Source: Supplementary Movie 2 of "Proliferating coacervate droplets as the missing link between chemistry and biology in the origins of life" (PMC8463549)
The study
The authors work on origin-of-life models with a cell-free chemical system. A synthetic disulfide precursor (Mpre, a cystine thioester with benzyl mercaptan leaving groups) is mixed in water with the reductant dithiothreitol (DTT). Reduction yields a cysteine thioester monomer designed to link into short peptides, releasing benzyl mercaptan. They ask whether such a mixture can build molecular assemblies.

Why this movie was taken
It is part of the basic description of the mixture under the microscope. It is a trimmed version of Supplementary Movie 1. Single-panel differential interference contrast (DIC) view, greyscale, no fluorescent marker; the bright and dark sides of objects are DIC shading, not a label. No cells are present. Recorded from immediately after adding Mpre and DTT to 12 h later, played at 4320 times real speed; no clock is printed in the frames seen. Field of view 50 µm × 50 µm. The concentrations used for this movie are not stated.

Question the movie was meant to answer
What, if anything, becomes visible in the mixture over time, and how do any objects change in number, size and shape and behave towards one another?

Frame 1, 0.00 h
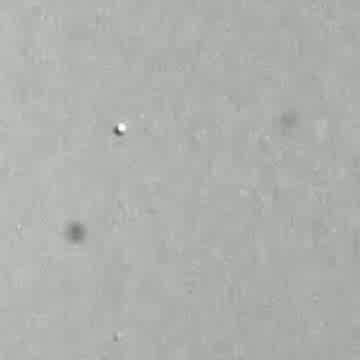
The system is a small set of reacting molecules in water, with no cells, enzymes or membranes. DTT attacks the disulfide of Mpre by thiol–disulfide exchange and closes into its own cyclic disulfide, freeing two cysteine thioesters. Each monomer then carries a nucleophilic thiol and amine alongside an activated thioester. By analogy with native chemical ligation, one monomer's thiol should attack another's thioester, expelling benzyl mercaptan, and an S-to-N acyl shift should then fix a peptide bond. Repeating this would give short, amine-bearing peptides, while the aromatic, poorly water-soluble benzyl mercaptan accumulates. The experiment asks whether these products stay dissolved or separate into a new phase, and whether that phase is liquid or solid. DIC can help because it responds to gradients in optical path: liquid droplets should be round and able to fuse, while solids should keep irregular outlines.

At mixing, the solution is still essentially one phase, with almost the whole field featureless. One sharply shaded particle, roughly 1–2 µm across, and a fainter one stand out; they could be early condensed material, undissolved Mpre or dust. The two diffuse dark spots lack DIC relief, so they are probably out-of-focus material or dirt in the optics. Assemblies too small to resolve cannot be excluded.

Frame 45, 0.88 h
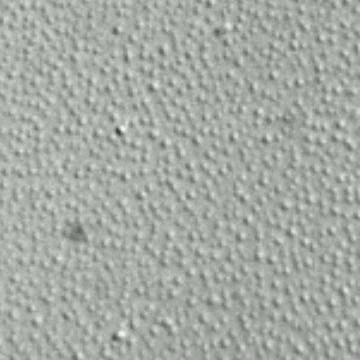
The mixture has crossed a solubility threshold and separated into two phases within minutes. The clock printed on Supplementary Movie 1, from which this field is cropped, reads only 6 min here and runs unevenly, so clock times follow the labels. The movie is a series of stills, each held for about 0.24 h of label time: nearly clear at 0 min, finely grained by 0.20 h (clock 1 min) and crowded with bodies roughly 1 µm across by 0.44 h (clock 5 min). So short a lag, with appearance across the whole field, fits reaction products quickly reaching supersaturation and nucleating at many sites. The original particle did not seed a spreading front. DIC cannot identify composition; a review of this chemistry describes droplets of peptide plus benzyl mercaptan [PMC9605134].

Between 5 and 6 min nearly nine in ten bodies stay within 0.5 µm of their places, with no clear fusion. A free body this small should wander about 10 µm in a minute, so these are probably resting on or stuck to the glass, having nucleated there or settled. Their change in shading at 0.68 h probably reflects a focus shift. They look rounded, favouring droplets, but are too near the resolution limit to rule out solid aggregates.

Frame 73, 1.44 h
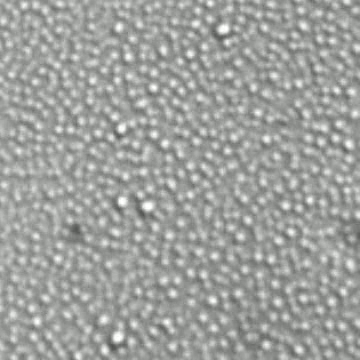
The condensed phase now seems to exist in two populations: a near-immobile layer and a few larger bodies exchanging with the liquid nearby. Over the three stills of this interval (clock 7, 9 and 11 min) more than four in five small bodies keep their places, which strengthens the case that they are held on the glass. Meanwhile, a larger body near the field's edge is present at 0.92–1.12 h (clock 7 min) but gone 2 min later, when another has appeared in the middle of the field. A second lies beside that one by 1.44 h (clock 11 min). Sudden appearance at nearly full size, about 1.5–2 µm, between stills 2 min apart suggests delivery from solution, probably by settling or diffusion, rather than growth in place.

The layer shows no clear fusion or thinning, but only about 4 min pass, so this says little about its long-term coarsening. The two newcomers remain separate, but with a gap between them they do not test whether the phase is liquid. The small bodies look brighter and rounder, but focus changes too, so continued growth fed by the reaction is plausible but unproven.

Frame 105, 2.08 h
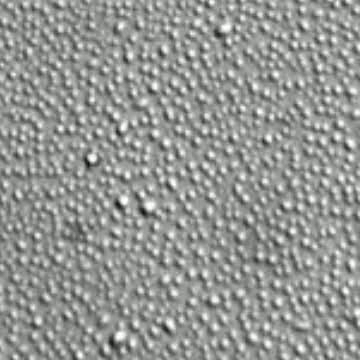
The condensed phase is still being delivered to the surface layer, while the layer itself hardly evolves over these 4 min (clock 11 to 15 min). A new body about 1.5–2 µm across is absent in the still at 1.64–1.84 h (clock 13 min) but present at nearly full size in the next, from 1.88 h (clock 15 min). Another seems to reach the field's edge by 1.66 h. The abrupt arrivals again favour capture from the liquid above, perhaps by settling of a denser phase. The first coincides with a refocus, but the other large bodies are visible on both sides of it.

The earlier central pair stays put with its gap intact, so those two bodies appear to stick where they landed. Without contact, fusion remains untested.

Nearly all the small bodies keep their places, with no clear fusion or loss, so merging and ripening between them are slow on this scale of minutes. Their sharper relief comes with the refocus, so it is not evidence of growth, and the reaction's present rate cannot be read from it.

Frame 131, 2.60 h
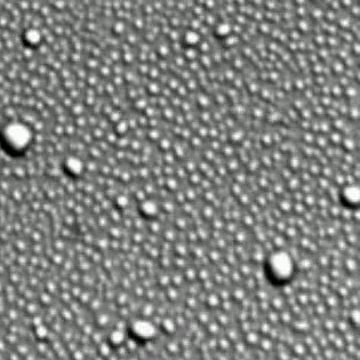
The condensed phase now reaches the glass as much bigger bodies, suggesting that the suspended phase is coarsening faster than the surface layer. A body about 4 µm across is present by 2.16 h (clock 17 min); another of similar size and a smaller one are there by 2.42 h (20 min), and two more by 2.60 h (21 min). Each appears between stills 1–3 min apart rather than swelling in place, so they probably grew in suspension, by coalescence or by taking up product, then settled.

Landed bodies do not always stick: one is replaced by 2.16 h by a teardrop-shaped body about 3 µm away, so it either hopped or left. By 2.42 h a bulkier body occupies almost the same spot, consistent with merging, though no contact was caught.

The first large body is elongated in all three stills, over about 4 min, and the newest is elongated in another direction, so DIC shading alone cannot explain both. A free, low-viscosity droplet would round up far faster; surface pinning or a viscous or gel-like interior could prevent this. More than nine in ten small bodies keep their places.

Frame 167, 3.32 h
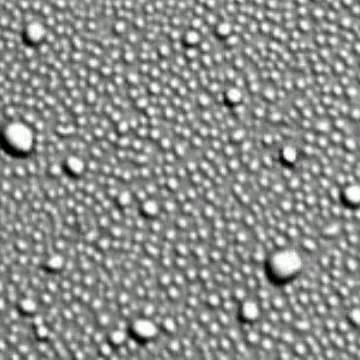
The condensed phase now behaves like a liquid wetting the glass: neighbouring bodies merge but do not round up within minutes. Close beside the large elongated body, two small bodies become one oblong by 2.84 h (clock 23 min); another oblong forms nearby by 3.08 h (25 min). By 3.32 h (27 min) the large body has spread sideways over its small neighbour, which is gone, and its long axis has turned, all within one 2 min gap. That gain looks too big for one small neighbour, so it probably also took up material from above. This weakens the case for rigid solids, although the large body had stayed elongated for about 8 min before that, pointing to pinned edges or a viscous interior.

Delivery continues: two bodies appear by 3.08 h and two more by 3.32 h. Each set is new in one still, so the stepping reflects 2 min sampling rather than bursts of supply. Another body, small at 3.08 h, is about 2 µm across by 3.32 h, so landed bodies also grow. About 95% of the small layer stays in place over these 6 min, so its coarsening is local.

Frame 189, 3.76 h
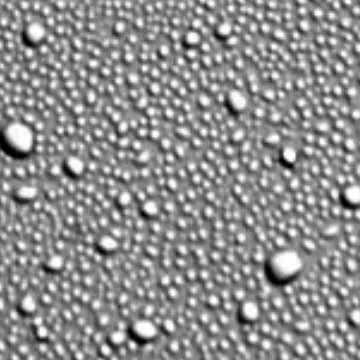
The condensed phase keeps moving from the liquid and the small layer into fewer, larger bodies, fast enough to see over just 2 min (clock 27 to 29 min). The clearest case is a 2 µm body that lengthens toward a small neighbour, which vanishes, as expected for coalescence of a wetting liquid. Elsewhere a pair of dots becomes one oblong. Two new bodies, nearly 3 µm long, lie where only small ones sat. Local dots are missing around them, so a settling droplet may have swallowed those beneath it, though several neighbours merging is also possible.

All of these changes belong to the single new still that replaces the last one near 3.56 h, so they happened at unknown moments within those 2 min, not necessarily together. The stillness on either side is only the same still being held, and delivery in steps cannot be claimed as a feature of the system. Older oblongs that outlast several successive stills still support pinning or high viscosity, if only over minutes. One curved oblong near the large body now resolves into separate dots, so not every oblong is a completed merger.

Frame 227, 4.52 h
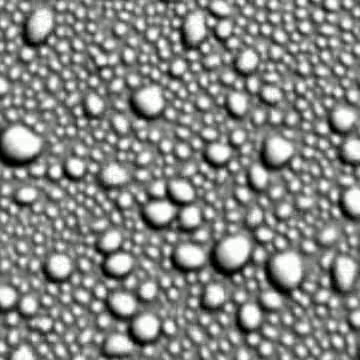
The condensed phase is shifting into large bodies: over about 36 min (clock 29 to 65 min) those with footprints above 3 µm roughly triple in number, and the biggest reach 5–6 µm. Successive stills are now 6–11 min apart instead of 1–3, so the change looks more sudden than it is. Much of the material probably arrives by settling. One body nearly 5 µm across occupies a spot that held only small dots at 4.02 h (clock 35 min); if similarly shaped, it equals roughly a hundred 1 µm bodies, far more than its footprint held. Ongoing reaction probably feeds the suspended phase, but sedimentation alone could explain the rise.

Liquid behavior gains support from shape relaxation. An angular, notched body that appears by 4.14 h (46 min) is rounder by 4.52 h (65 min), as surface tension would make a viscous, partly pinned droplet after merging. The established large bodies also enlarge and change outline.

Yet proximity does not guarantee fusion: a tight pair stays separate for about 19 min from 4.14 h, and a central cluster for about 10 min from 4.40 h. Slow drainage of the water film, charge repulsion or surface pinning could hold them apart, although narrow gaps may hide in the DIC shading.

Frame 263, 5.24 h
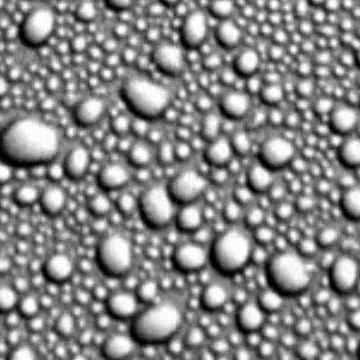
The condensed phase is now coarsening mainly around bodies already on the glass, and coalescence explains more of it than before. Between clock 65 and 85 min (by 4.88 h) two adjoining bodies, each 3–4 µm, become one oval about 6 µm long, lying along the line that joined them, and a lower droplet becomes another 6 µm oval as it joins a neighbour. In the central cluster a small body disappears as its neighbour lengthens into its place by 5.12 h (clock 95 min). An upper body extends over the dots beside it, reaching about 7 µm. So the earlier separation reflected a delay, probably slow film drainage or surface pinning, rather than lasting stability; the other cluster members still appear distinct.

Wedge-shaped and angular bodies also become rounder, consistent with surface tension acting on liquid. Yet both merged ovals are still oval 10 min later, so pinning or viscosity still resists full relaxation.

The largest body widens from under 6 to about 8 µm within half an hour, too much for the lost dots alone, suggesting continued supply from above. Many small bodies elsewhere persist, so coarsening remains uneven.

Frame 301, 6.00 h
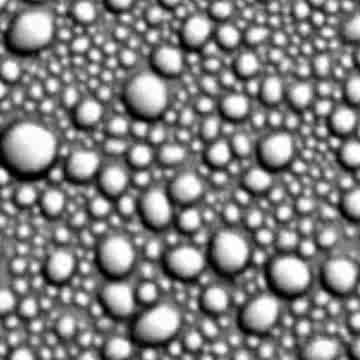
The condensed phase behaves more clearly as liquid: surface tension now rounds even its largest bodies. Within about 10 min (clock 95 to 105 min, by 5.36 h) the largest goes from about 8 × 6.5 µm to a circle some 7.5 µm across. The upper wedge-shaped body rounds within another 10 min gap, between the stills before and after 5.74 h. Near the lower edge, two neighbours become one oval by 5.36 h, lying along the line that joined them. Another body turns angular by 5.52 h as it gains material, then becomes more rounded.

A 6 µm oval beside it barely relaxes throughout these 40 min. Since larger droplets of the same fluid should round more slowly, this favours local pinning on the glass over uniformly high viscosity, which would slow every droplet.

Small bodies are becoming sparser, with some pairs forming oblongs, so mergers probably feed much of this coarsening; ripening and settling may contribute. The three close central bodies remain distinct, so proximity still does not guarantee fusion.

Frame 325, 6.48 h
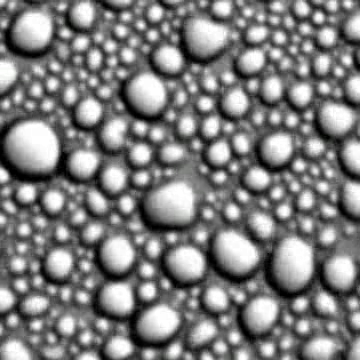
The condensed phase now coarsens mainly by coalescence among bodies already on the glass. The central three, neighbours for more than an hour, become one body about 7 µm across between the stills on either side of 6.24 h (clock 2.25 to 2.58 h). The new footprint is about 0.8 of their combined footprints, roughly what merging at constant volume allows, so little extra supply is needed. Their long separation was therefore a delay, with rupture of a thin water film probably the slow step; the flow afterwards took less than 20 min.

By 6.48 h (clock 2.92 h) two neighbours near the upper edge have become one wedge, and two large bodies on the lower right have extended over small neighbours that are now gone. Bare ground lies beside the central body and the wedge, where material was drawn in or small bodies swallowed, so at least part of the liquid's edge can retreat across the glass. Yet the central body keeps a straight side in both stills, 20 min apart, and a smaller merged body stays notched, so local pinning still slows rounding. With stills 20 min apart, these mergers need not have been simultaneous.

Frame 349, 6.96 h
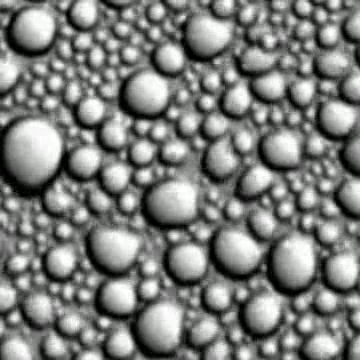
The condensed phase keeps collapsing into larger surface droplets, but visible neighbours may not supply all of it. The largest droplet, about 8 µm across, stretches to roughly 8.5 × 10.5 µm by 6.96 h (clock 3.58 h) over a small neighbour that disappears. A 5 µm droplet becomes a 7 µm wedge by 6.72 h (clock 3.25 h) as small bodies on both sides vanish, its footprint growing by almost half. If the droplets kept similar shapes, both gains exceed the lost neighbours' volume, so surface coalescence alone may not suffice: more material settled from above, or droplets flattened and spread. A contrast change, probably focus, makes smaller swelling unreliable.

Coalescence clearly continues: near the right edge, two neighbours become one oval by 6.96 h, and right of centre a body extends over the one below while another neighbour stays distinct.

Rounding remains uneven. The upper wedge becomes rounder, yet the central droplet keeps its straight side for about an hour after merging, strengthening the case for local pinning.

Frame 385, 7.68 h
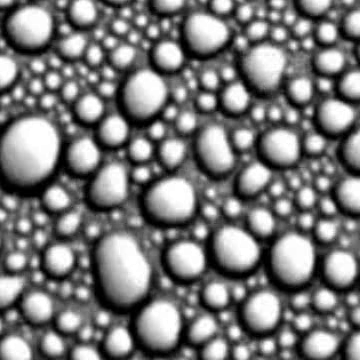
Coalescence on the glass is now opening clear ground. By 7.44 h (clock 4.25 h) a wedge-shaped droplet, a 5 µm droplet below it and small neighbours become one oblong about 7.5 × 10.5 µm. Its footprint is about equal to those of the two larger partners combined; at constant volume and similar shape it should have shrunk, so the new droplet is flatter, held wide by pinned edges, or also fed by its small neighbours and the liquid above. A bare strip remains where the wedge's upper edge drew back. Two bodies above it also become one wedge, and by 7.68 h (clock 4.58 h) an upper-right pair is one droplet beside bare ground.

A small body occupies formerly bare ground by 7.68 h, suggesting that settling or fresh condensation continues, although it may have slid there.

The central droplet has finally lost most of its straight side, some 2 h after it merged, so pinning delays rounding without permanently stopping it. A body right of centre fuses with its upper neighbour by 7.20 h (clock 3.92 h) yet stays concave opposite a third, still-separate droplet for at least 40 min; pinning, or a water film resisting contact, could hold that shape. Contrast changes make slight swelling elsewhere unreliable.

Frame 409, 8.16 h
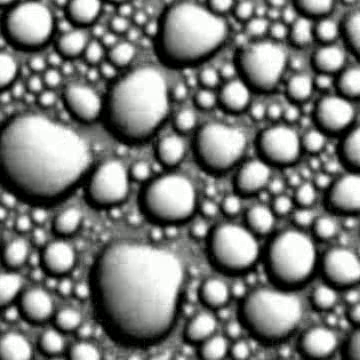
Coalescence is becoming a cascade, because each merged liquid droplet reaches into its next neighbours. By 7.92 h (clock 5.08 h) the upper wedge absorbs the 5 µm droplet beside it, and a lower-right droplet takes in its neighbours. Several more mergers are present half an hour later, by 8.16 h (clock 5.58 h). The large oblong joins two droplets, spanning about 12 × 13 µm; the largest left-hand droplet spreads over its neighbours; and the concave body finally fuses with its third partner, so that separation was only a delay. The stills are 30 min apart, so these mergers, including the oblong's two, may have come one after another.

At constant volume and similar shape, footprint should shrink on merging. The 12 µm droplet instead covers about nine-tenths of its three main partners' combined area, and the left-hand one covers more than its partners did, so both have probably flattened, been held wide by pinned edges, or gained material from other neighbours or from above.

Tiny bodies dot the newly cleared glass, either residues left by retreating edges or fresh condensation.

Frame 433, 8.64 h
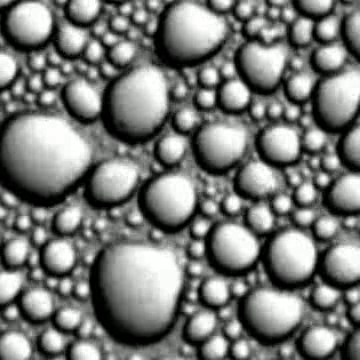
Coalescence continues, and the liquid relaxes at some contacts while others stay blocked. By 8.40 h (clock 6.08 h) two droplets at the right edge have become one about 9 µm long, and the concave droplet right of centre, fused by 8.16 h, has largely filled its hollow, within half an hour to an hour. Its earlier concavity therefore reflected local pinning or an intervening water film more than a stiff interior. By 8.64 h (clock 6.58 h) the droplet beside the largest left-hand one has lengthened over a small neighbour, now gone, and the body below the formerly concave droplet has absorbed another.

The upper-right wedge shows a notch in its top at 8.40 and 8.64 h, facing a small irregular cluster. At 8.16 h, in sharper focus, the same top is almost flat and the cluster resolves into separate dots, so the notch may partly be a focus effect. A trapped water film could dent the surface there, or fusion may have stalled on a pinned edge.

Bodies approaching 2 µm now stand beside the 12 µm droplet where only tiny dots lay. Fresh condensation, settling or local mergers could supply them; the contrast shift makes finer growth uncertain.

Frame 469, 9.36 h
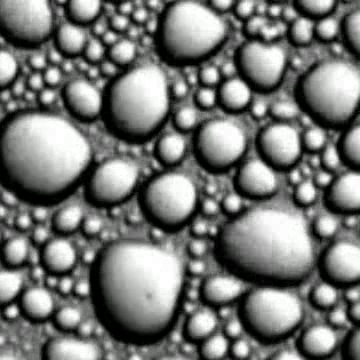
The condensed liquid keeps coarsening through ruptures that come only after long close contact. Two 7–8 µm droplets at lower right sit almost touching through the still at 9.12–9.32 h (clock 7.58 h), then are one body about 13 × 11 µm by 9.36 h (clock 8.08 h), with several small neighbours above them gone. That delay fits a thin water film draining before it breaks. The compact outline shows that the interior can flow within half an hour, the gap between stills, though flattened sides suggest pinning. Elsewhere, the right-edge droplet stretches by 8.88 h (clock 7.08 h) and has taken in its neighbour and rounded by 9.12 h (clock 7.58 h), while a lower-left merger leaves bare, finely dotted glass.

The notched upper wedge loses part of its notch without absorbing the irregular cluster above it, favouring a persistent film over stalled fusion. The lower droplet just right of centre also fills its hollow.

The 12 µm droplet carries a fixed dark dot from 8.88 h, possibly trapped water or a particle. A roughly 2 µm body now occupies previously cleared ground nearby; local mergers, settling or condensation could explain it.

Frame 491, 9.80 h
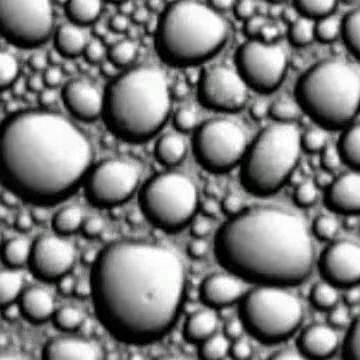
The condensed liquid keeps coarsening in local mergers, with surface tension erasing necks but leaving elongated or angular outlines. The two droplets just right of centre stay separate through the still at 9.36–9.56 h (clock 8.08 h), then are one smooth oval about 6.5 × 10.5 µm by 9.58 h (clock 9.08 h), along the line that joined them. A full hour separates these stills, so the movie shows that the neck has filled but not how fast. The oval's one view here cannot show whether it is still rounding. The 13 × 11 µm droplet below stays elongated an hour after it was first seen merged, which points to edges pinned on the glass.

Above centre, a 4.5 µm droplet and two smaller neighbours become one angular body, about 6.5 µm wide, with small specks and weaker relief. It may have spread into a thin, pinned layer that trapped water or tiny droplets, though compression could contribute to the texture. Near the left edge, another droplet widens over small neighbours.

Most other large droplets hardly change over the hour, and the contrast shift makes fading of the smallest bodies poor evidence of dissolution.

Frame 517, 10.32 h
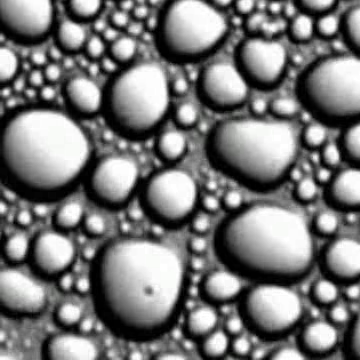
Coalescence keeps feeding the largest droplets, with necks filled by the next hourly still and whole-droplet rounding much slower. The 7 µm droplet and the oval right of centre stay separate through 9.98 h (clock 10.08 h), then form one wedge about 12.5 × 10 µm by 10.06 h (clock 11.08 h). The oval had kept its shape for an hour before that. The wedge's left edge has drawn back by 1–2 µm, so part of the contact line slides on the glass, yet a straight upper side joining the partners' former tops persists to 10.32 h (clock 12.08 h), consistent with pinning there. By 10.06 h the large upper-right droplet also extends out of view, and two lower-left droplets become one oblong beside freshly bared ground.

The angular body above centre has smoothed and rounded an hour later, by 9.98 h, still separate from its close neighbour. Its former specks may have been compression residue, since new large shapes in this movie often start mottled and clear within the same held still; an hour is also enough for real relaxation.

Small bodies look crisper from 9.88 h, probably after a refocus, and mostly persist; this is not evidence of new condensation.

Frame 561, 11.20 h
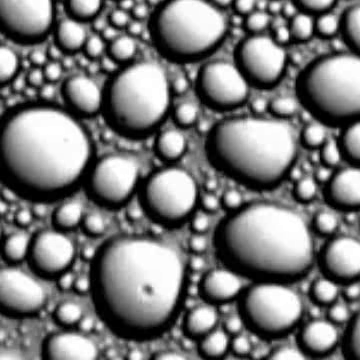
Coarsening of the condensed liquid slows to a near-pause: over 3 h (clock 12.08 to 15.08 h) no two large droplets visibly merge, although several sit almost touching. Close contact therefore still does not guarantee fusion, as expected if intervening water films drain slowly or pinned edges hold droplets apart. The 25 large droplets that can be followed also keep their footprints to within about 1% at the median, so neither settling nor uptake of new product visibly enlarges them; supply has probably nearly run out.

The clearest change is local. By 10.90 h (clock 14.08 h) the heart-shaped droplet at upper right has largely filled its top notch, and the irregular cluster above it has become a rounded body with smaller ones alongside. Part of that material may have joined the droplet, though retraction could also contribute; a hollow remains facing the small bodies.

The wedge right of centre keeps its straight upper side about 4 h after it was first seen merged, supporting pinning. Faint dark specks also mark two other large droplets, while the older inclusion persists in its place and darkens. Recurrence favours trapped water or another separated phase over a single dust particle, but does not prove either.

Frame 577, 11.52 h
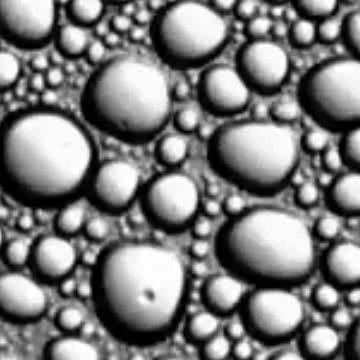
Coalescence resumes: the near-pause was only a lull while droplets sat at closed contacts. By 11.28 h (clock 17.08 h), 2 h after the previous still, the upper droplet left of centre has joined neighbours about 5.5 and 4 µm across, which are gone. Its left edge has drawn back nearly 3 µm over the lost neighbour's site, leaving bare glass, so the contact line slides there. A bulge toward the lost upper neighbour and a notch beside it show in this still and are smoothed into a round outline about 12 µm across in the next, at 11.52 h (clock 19.08 h). Surface tension therefore completes the rounding within 2 h, but stills this far apart cannot show whether it flowed steadily or was briefly pinned. Several tight pairs elsewhere stay separate. The whole field also shifts by about 0.8 µm before the merged still, so a small disturbance may have helped break the films.

The upper-right droplet fills its remaining hollow by 11.28 h as an adjacent small body vanishes, favouring uptake. In the 12 µm droplet below, the fixed inclusion is shaded opposite to the droplets, suggesting a lower-index pocket such as trapped water rather than a dense particle.

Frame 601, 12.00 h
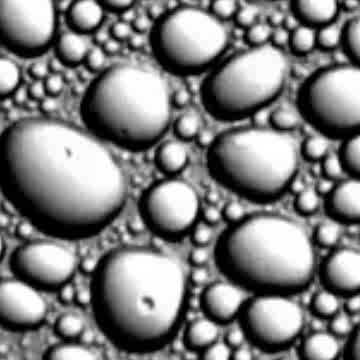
The condensed liquid is still coarsening at the end of the recording, labelled 12 h but 23.08 h by the printed clock, so the system has not settled into a stable set of droplets. By 11.76 h (clock 21.08 h) the largest left-hand droplet, its 6 µm neighbour and two smaller bodies below become one oval about 18 µm long. Its edge has drawn back about 2 µm where the neighbour sat, leaving finely dotted glass, and has advanced below over the small bodies. A 6 µm pair at upper right and a lower-left pair also each become one smooth oval. None rounds visibly over the next 2 h, although surface tension rounds other merged droplets in that time, again suggesting pinned edges.

The whole field shifts by about 1 µm in the same 2 h gap between stills. A small bump could have broken several water films together, but the mergers may equally have come separately within those 2 h.

The speck in the left droplet becomes clearer but stays within about 0.5 µm of its place relative to surrounding droplets despite the merger, so it is probably anchored to the glass, as a trapped water pocket or particle could be.

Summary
DTT should reduce Mpre to cysteine thioester monomers that can link into peptides while releasing poorly soluble benzyl mercaptan. This chemistry is inferred; the movie shows only its physical outcome. The frame labels spread 51 stills evenly over 12 h, but the clock printed on the uncropped recording (Supplementary Movie 1) runs unevenly to 23.08 h. It differs from the caption's 12 h and is used here for rates. The mixture is almost clear at 0 min, grainy by 1 min and crowded with roughly 1 µm bodies by 5 min (labels 0.20 and 0.44 h), as expected when products reach supersaturation and nucleate at many sites. Most bodies then stay in place, probably on the glass. Larger bodies appear among them from about 7 min, probably settling from above. Clear mergers begin by 25 min (label about 3 h), and by 2 h (label 5.8 h) surface tension visibly rounds large bodies, so the condensed phase behaves as a wetting liquid. Contacts can stay closed for minutes to hours. Necks are filled by the next still, while pinned edges keep some outlines angular or oval for hours. Coarsening is fastest in the first few hours and slow after about 8 h, yet mergers continue to the end, leaving a droplet about 18 µm long. Coverage rises from roughly two thirds to about 85%, so condensed volume probably grew early, though flattening could contribute; between 12 and 15 h unmerged large droplets do not measurably grow.

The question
The movie clearly shows that visible liquid-like droplets form, fuse and coarsen. Almost nothing is present at 0 h; about 700 bodies, nearly all small, can be separated at 23 min, about 440 at 1.4 h, 240 at 3.9 h and 165 from 7.6 h (labels 2.84, 4.80, 7.20 and 9.12 h), mostly rounded, oval or angular by then. Neighbours fuse after variable delays, for example the central three between 2.25 and 2.58 h and the lower-right pair between 7.58 and 8.08 h (labels 6.24 and 9.36 h). I saw no convincing division. The movie answers only partly how droplets grow: fusion is visible, but settling, uptake of product and ripening are not separated. It cannot identify composition, show peptide formation or prove dependence on DTT; a review reports peptides up to at least tetramers and droplets of peptide plus benzyl mercaptan [PMC9605134]. Stills 1 min to 2 h apart limit event timing and cannot show whether mergers coincide.

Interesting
1. Droplets resist fusion at close contact, sometimes for hours, then merge. Charged, amine-bearing products could stabilise the water film between them. The delay is well supported, its cause is not, and the speed of merging is only bounded by the gap between stills. Varying salt and pH while measuring zeta potential and fusion delay, with faster imaging, would test this.

2. Large droplets contain dark inclusions. One persists and darkens in place for 16 h (label 8.88 h to the end), and another keeps its place through a merger (label 11.76 h). Opposite DIC shading suggests trapped water or another lower-index phase anchored to the glass, with low to moderate confidence. Confocal stacks with a water-soluble dye, or Raman mapping, could distinguish these from particles.

3. Small bodies appear on glass cleared by retracting droplets, including roughly 2 µm bodies by 8 h (label 9.36 h). Renewed condensation would imply continuing supersaturation, but residues, settling or local mergers are equally possible, and a patch bared by about 7 h (label 8.88 h) stays only finely dotted for many hours. Quenching the reaction, replacing the overlying liquid and using non-wetting glass would help separate them, alongside a time course of products.

